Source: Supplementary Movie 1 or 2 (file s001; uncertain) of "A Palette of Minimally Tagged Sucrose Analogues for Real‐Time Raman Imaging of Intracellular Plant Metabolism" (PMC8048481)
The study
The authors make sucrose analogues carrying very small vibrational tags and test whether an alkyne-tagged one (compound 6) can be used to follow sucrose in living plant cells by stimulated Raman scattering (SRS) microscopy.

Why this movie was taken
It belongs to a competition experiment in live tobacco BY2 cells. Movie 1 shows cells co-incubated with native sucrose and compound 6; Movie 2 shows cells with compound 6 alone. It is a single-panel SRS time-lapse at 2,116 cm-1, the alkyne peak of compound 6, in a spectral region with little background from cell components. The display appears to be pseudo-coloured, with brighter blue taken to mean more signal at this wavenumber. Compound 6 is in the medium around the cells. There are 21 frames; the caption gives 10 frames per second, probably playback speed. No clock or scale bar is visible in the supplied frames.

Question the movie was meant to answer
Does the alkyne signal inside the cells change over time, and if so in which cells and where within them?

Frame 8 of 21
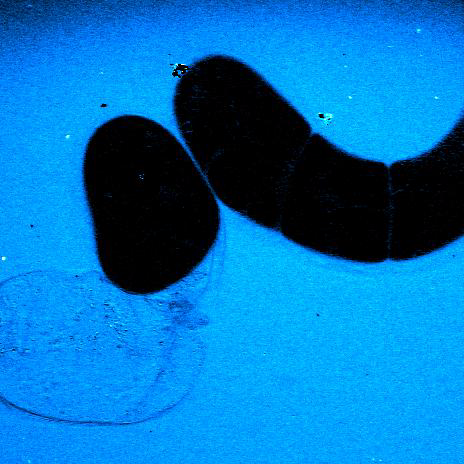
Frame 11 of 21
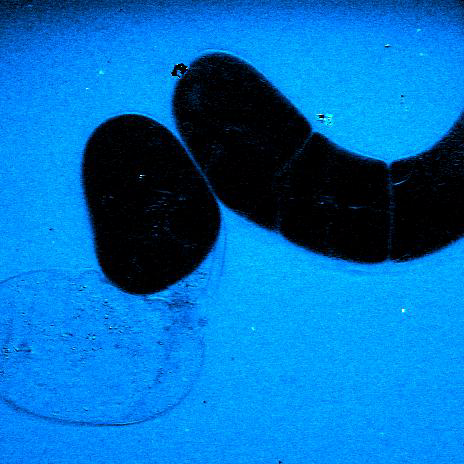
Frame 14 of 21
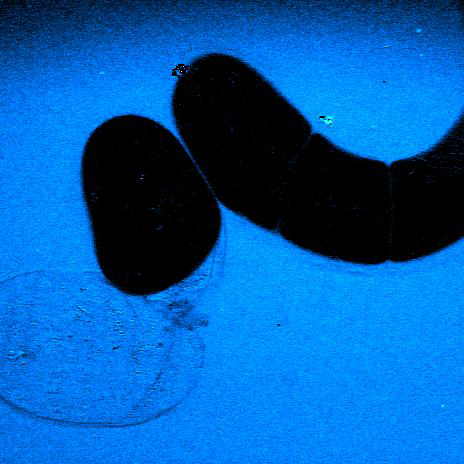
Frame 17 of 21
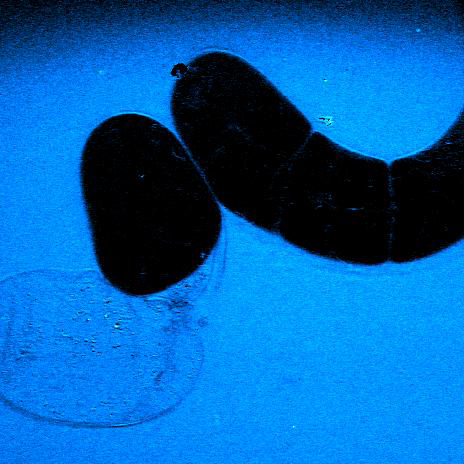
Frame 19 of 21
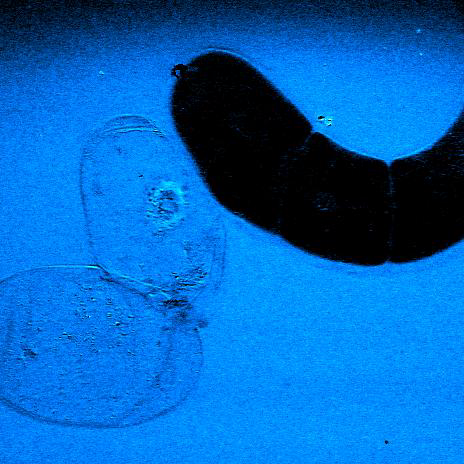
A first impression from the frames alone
The separate cell may lose its cytoplasmic strands several frames before its barrier fails. Seen: at frame 10, with sharp rims, the separate cell shows many fine strands and specks around its centre. By frame 16, also with sharp rims, its interior is almost blank apart from one fixed speck and small traces at its edge, while the file's middle cell still shows its strand and the end cell its patch. The blanking is therefore not simply defocus of the whole field. A granular patch at the nuclear position at frame 15 shows that the nucleus is still there. Known: transvacuolar strands and streaming depend on actin and energy, and they can fail before the vacuole ruptures in dying plant cells. Inference: the cell may have been in trouble well before probe entered at frame 18, which would make strand loss a label-free early warning. My earlier notes treated this fading mainly as a focus change.

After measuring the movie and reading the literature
Strand fading before cell filling is not distinctive
A plant cell's inner threads fade in the two frames before it fills with tagged sugar, but in this one cell they had faded and returned before, and threads in surviving neighbours fade too, so the movie does not show an early sign of death.

A vacuolated tobacco cell carries its cytoplasm under the wall, around the nucleus and in strands across the vacuole. The first reader saw strands at frame 10, an almost blank interior at 16 and sugar entry at 18, and proposed strand loss as a warning of barrier failure.

What cannot be tested comes first. There is one such cell, no depth series, no actin or viability marker and no frame interval. A change of imaged section cannot be told from movement of cytoplasm.

The frame 10 to 16 difference is real. Signal-bearing pixels around the nucleus fall from 3.2% to 0.0%, while the middle cell keeps part of its strand and the end cell's tip brightens at similar rim sharpness.

It is not a distinct loss. The region is blank in 11 of 17 pre-entry frames, and after all three earlier blank runs it recovered. One of those runs lasted five frames, against two before entry. The brightest frame is 15, immediately before the supposed loss. The surviving middle cell has two blank runs, 5 of 21 frames. In the paper's Figure 4, four of six numbered cells keep a clear patch in the last panel before filling and two show little; panels are minutes apart.

I first blamed a six-frame imaging cycle. The cycle exists: the septum repeats at lag 6 with r 0.81, and so do the end cell, the middle cell and the separate cell's outer band. But the separate cell's centre does not follow it (r -0.23, p 0.71), and I withdraw that explanation for the fading. Evidence of changed optical section remains: chain area steps at frames 9 and 15, the separate cell with it. Why is untested.

Other results also favour the first reader. At matched frames 4, 10 and 16 the centre falls to zero while the middle strand falls to a third. At 16-17 the deep interior is empty and the outer band is at its maximum, although a surviving cell's outer band also peaks at 16. A weak model built from neighbouring signals predicts more than is seen, by 1.6 and 0.9 error SDs, within earlier misses.

The paper shows this field as Supplementary Figure 9b, compound 6 alone, and calls the filling vacuolar accumulation; it does not discuss strands in the passages I read. The nearest study opened, in lace plant, finds strands increasing early and the vacuole swelling before rupture; no such swelling appears here. I conclude that this cell's fading is within its own earlier range. An outward withdrawal of cytoplasm just before entry remains possible, but unlikely.

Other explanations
1. Imaging cycle alone as the cause of the central fading, about 5%: seen in septum, end cell, middle cell and the separate cell's outer band, but test against it for the centre, which is brightest at 15 when the other cells are dimmest.
2. Real strand loss or cytoplasm withdrawal linked to coming failure, about 10%. For: centre emptier at 16 than at matched frames; deep interior 0.00% at 16-17. Against: n = 1 cell, 2 frames, 3 earlier reversible runs, brightest patch at 15, and 4 of 6 Fig 4 cells keep a patch in the last panel before filling, though panels there are about 155-160 s apart.
3. Streaming arrest hiding strands from the on-minus-off image, about 5%. For: subtraction in Methods. Against: a peripheral feature appears or shifts between 16 and 17. Not tested directly.
4. Random noise or compression alone, about 5%: against, the frame 4/10 pattern correlates with several other frames at 0.5-0.8.
Plane change and ordinary movement are not separated within the 75%.

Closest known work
Nearest opened: PMC3466136 (passages), lace plant developmental cell death. Same: orders strands, actin, vacuole and membrane collapse. Differs: strands increase early, actin breaks down later, the vacuole swells and displaces the nucleus before rupture; hours-long, stained. Left as new here: only an untested possibility of central emptying two frames before entry, in one cell.
PMC4390986 (passages): vacuole rupture before death in aluminium-treated BY2 cells; no strand warning in passages read.
PMC1190192 (passages): tobacco suspension-cell vacuoles in 3-D with strands radiating from the nucleus; single sections can misrepresent them.
PMC10946860 (not opened): German-edition duplicate of the source.
Work recalled on elicitor-treated BY2 vacuoles was searched for but not found.

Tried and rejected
My first report blamed mainly the six-frame cycle; the direct test rejected this for the separate cell's centre, so novelty is changed from artefact to not real (no distinct loss event). I also first counted cells 4-6 and 1 in Fig 4 without stating the two others; enlarged panels give 4 of 6. First rim-width fit failed in many frames and was replaced. An apparent frame 18 band on the frame 4/10 strand (r 0.66) was driven by the rim; masked r was -0.07 and 0.14, so it is no proof of persistence. Pre-entry swelling: not seen. The first cell to fill is already filling at frame 1 and cannot be tested. Frame interval is not fixed by '10 frames per second' or 'every 3 sec'.

